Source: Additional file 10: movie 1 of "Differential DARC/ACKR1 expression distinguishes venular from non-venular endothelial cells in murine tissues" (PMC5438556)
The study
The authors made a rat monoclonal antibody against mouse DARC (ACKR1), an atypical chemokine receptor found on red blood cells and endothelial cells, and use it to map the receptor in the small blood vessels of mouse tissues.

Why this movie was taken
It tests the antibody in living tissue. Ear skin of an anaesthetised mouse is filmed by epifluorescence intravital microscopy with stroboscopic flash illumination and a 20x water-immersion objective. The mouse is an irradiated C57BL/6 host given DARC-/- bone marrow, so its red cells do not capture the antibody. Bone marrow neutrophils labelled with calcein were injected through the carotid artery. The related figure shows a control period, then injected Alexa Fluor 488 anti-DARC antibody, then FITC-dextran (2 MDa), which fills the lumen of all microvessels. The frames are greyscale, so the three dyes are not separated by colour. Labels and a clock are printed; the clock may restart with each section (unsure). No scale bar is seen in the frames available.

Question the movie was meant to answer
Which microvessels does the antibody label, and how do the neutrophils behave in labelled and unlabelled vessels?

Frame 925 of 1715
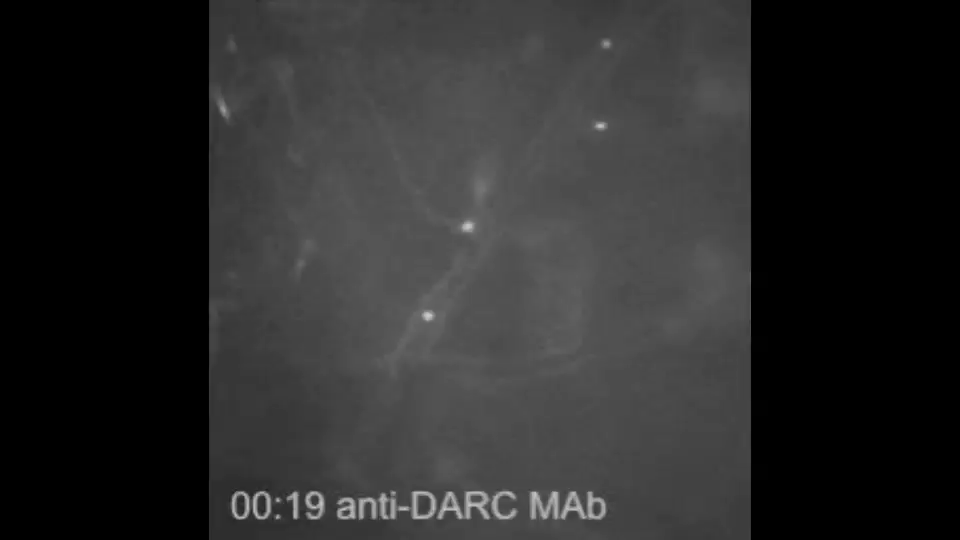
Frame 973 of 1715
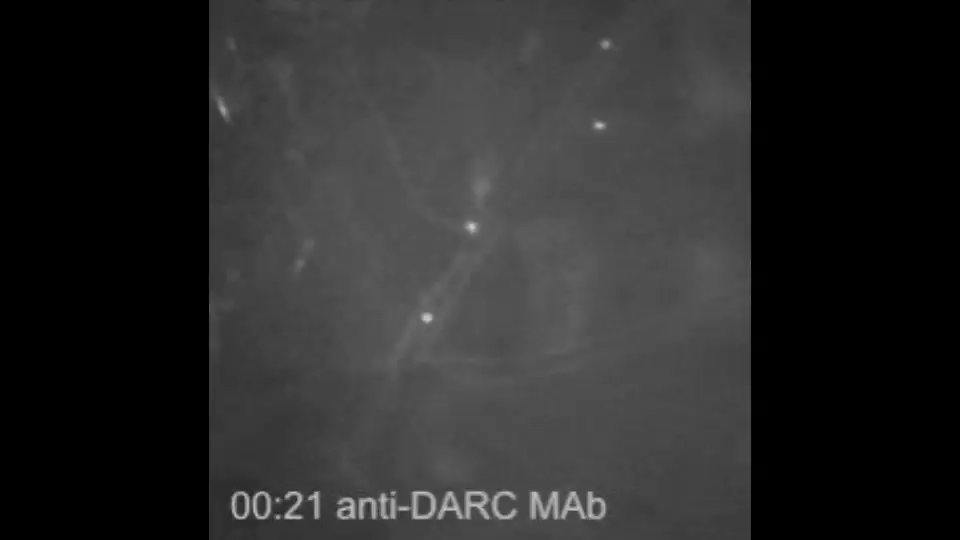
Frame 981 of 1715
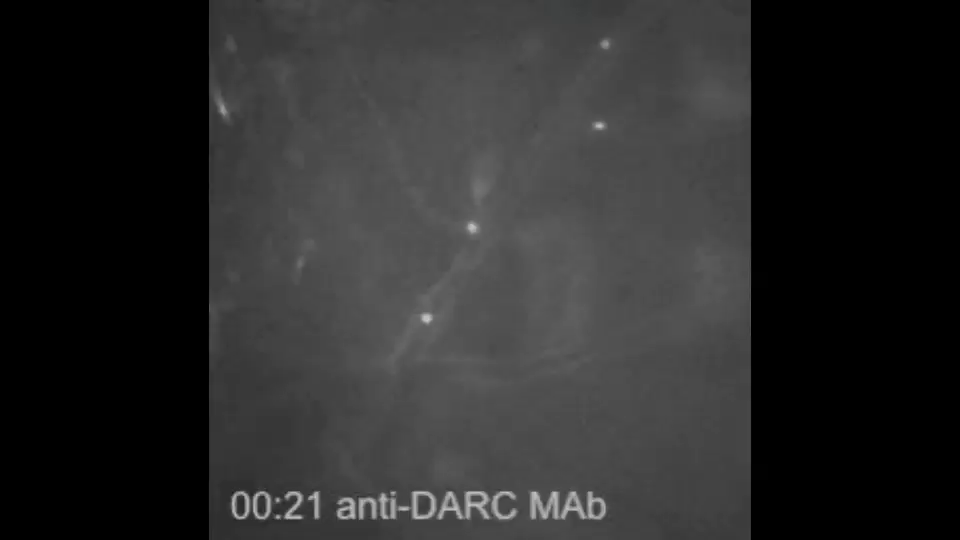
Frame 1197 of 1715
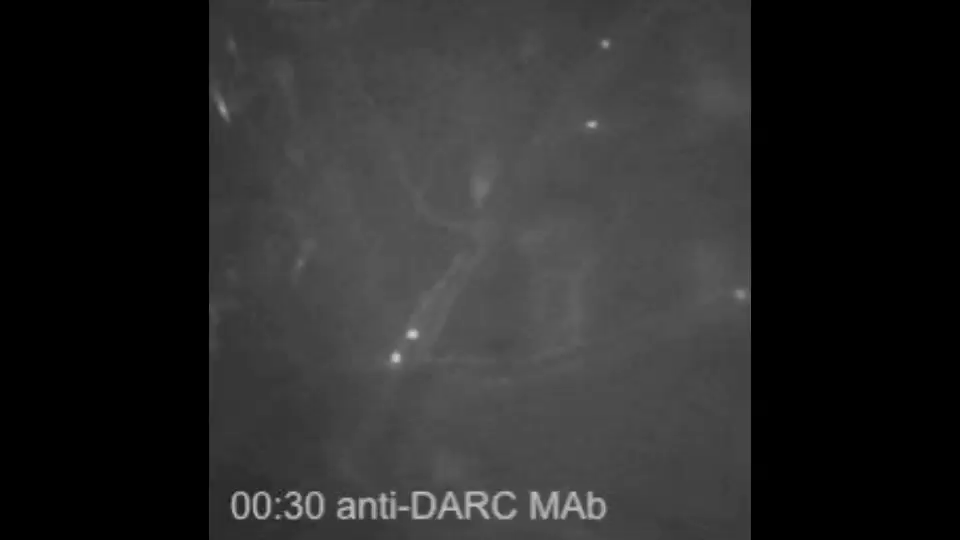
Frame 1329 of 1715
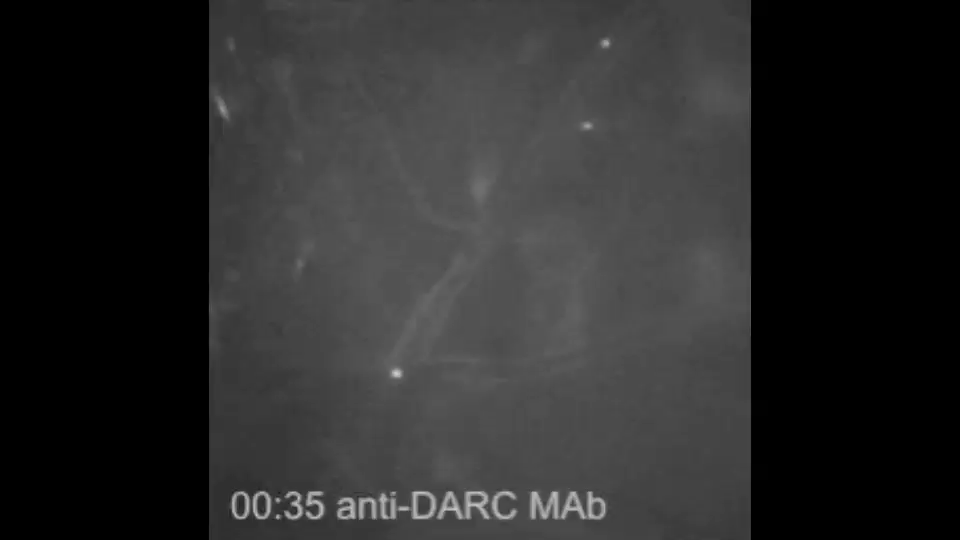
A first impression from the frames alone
Fast neutrophils brake beside an already rolling neutrophil: possible secondary capture. Seen: one round cell creeps on the labelled wall. Between about 25 and 27 s a newcomer runs past the upper junction and slows next to it, and just before 28 s the released branch-mouth cell is swept down to the same pair. Two cells remain afterwards. Known: in other work, adherent neutrophils can catch passing ones through L-selectin and PSGL-1, directly or in the wake of the adherent cell. Inference: some capture here may depend on a neutrophil already on the wall rather than on endothelial DARC or selectin alone. A sticky wall patch or local flow would look the same, and there are only two events.

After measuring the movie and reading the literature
One neutrophil slows near another, cause unproven
One fast neutrophil slowed as it met a slowly rolling one, but two others braked just as sharply where no labelled cell was ahead, and another ran past two rolling cells and was swept away, so the movie does not show that neutrophils catch each other.

The question is whether a rolling neutrophil catches others that pass it. The decisive test, blocking L-selectin or PSGL-1, is absent, so any molecular cause is untested. What can be tested is whether braking needs a neighbour.

One of the two reported events is real. Cell A crept along the wall; newcomer B halved its speed 55 to 32 px upstream of A, touched it at frame 1105, rolled round it and settled into slow rolling about 17 px downstream.

The second event was misread. Cell C overlapped A at 1135 and B at 1138, and a faint spot continued downstream at 1141. Its steps were 69, 43, 37 and 52 px: it slowed while passing the pair, then escaped. The slowing could reflect a brief interaction, obstruction or local flow. In all, 1 of 4 passes within 10 px of a slow cell ended in rolling; B passed the branch-mouth cell at about 4 px while speeding up.

Neighbours are not needed for sharp braking. An automatic search of the main venule found two true sharp stops, A itself at frame 901 and a cell in the control section at 331. In 2 of 2 no labelled cell was ahead, and the nearest was 93 and 160 px away. The search misses B's gradual braking, so it shows that cells can stop alone, not that B did. Unlabelled host leukocytes cannot be seen.

Dextran shows the lumen widening from about 23 to 35 px and more across the stretch, which may lower velocity and wall shear. This is inference and not the whole cause: the control cell stopped at s 322, before most of the widening, and C sped up in the widest part, perhaps through tributary inflow.

I favour ordinary wall rolling with tethers that break and re-form, about 75%. The authors invoke constitutive selectin rolling in this tissue, and tether breaks are known to make neutrophils jump. Secondary capture of B remains possible at about 10%. It is a known mechanism, and one event would not make it new.

The source paper shows this field in Fig. 6d and plots rolling fractions in 6g. The passages and supplements opened do not discuss cell-cell capture. The cremaster movie shows one cell slowing away from the other tracked roller, and no capture, but its sampling is too sparse to count as a negative. I judge the interpretation unsupported and the behaviour ordinary.

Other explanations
1. Secondary capture through L-selectin/PSGL-1, direct or in A's wake, as the cause of B's capture: about 10%. For: B touches A and ends about 17-20 px downstream; C slows from 69 to 37 px per step while passing A and B, then speeds up. Against: 2 of 2 sharp brakes with no labelled cell ahead; B slows before contact; C escapes; B passes the branch cell at about 4 px while accelerating.
2. Mechanical obstruction without a bond, mainly as a contributor to the slowing of B and C at contact: about 25% (may coexist with the best explanation). For: B's path curves round A; C regains speed after passing. Against: force and depth are not measured, and both slow in a widening stretch.
3. Locally sticky wall patch as contributor: about 30%. For: several slow stretches at s 370-435. Against: the two sharp stops are 49 px apart; antibody brightness was not tested as a predictor.
4. Tracking swap (B stops, A is knocked ahead): about 5%. Fits keep one spot at (413-414,331) while the other moves round it, but saturated equal spots cannot prove identity.
5. Splice or display artefact: under 3%; positions are continuous.

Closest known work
Nearest opened: PMC5437312 (by keyword). It states that flowing neutrophils use L-selectin/PSGL-1 to tether to neutrophils already rolling on P- or E-selectin and then transfer to the surface in vitro, and that in vivo this may matter more in larger venules. Same: the proposed mechanism. Differs: flow chamber and mutant mice; no bond is tested here. Nothing is left as new beyond one unproven candidate in resting skin.
PMC4928115 (opened by keyword): tether breaks give forward microjumps. Same: jumps within slow rolling. Differs: visible tethers in vitro.
PMC2193449 (Eriksson 2001): tried, not available.
PMC3281875: opening of abstract only; adherent cells and local flow in a chamber.

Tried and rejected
My first version titled the result as slowing where the vessel widens; the control brake at s 322 and C's later speeding up do not fit that as the sole cause, so it was narrowed. A control brake at frame 109 (s about 413-425) is not counted as empty-wall, because a fast tributary cell was about 21 px away. A's slip and slowing near frame 1300 is supportive but below the strict criterion. Whole-frame correlation gave impossible shifts and was replaced by landmarks: (33,50) px for control (r 0.82-0.97) and (33,92-94) for dextran (r 0.62-0.95). A width profile with a bad shift was discarded; the final one used (34,87), about 5 px short. Single-Gaussian fits could not separate the cells at 1108-1111. The clock montage was cropped too tightly. The automatic linker swapped identities at the branch cell.

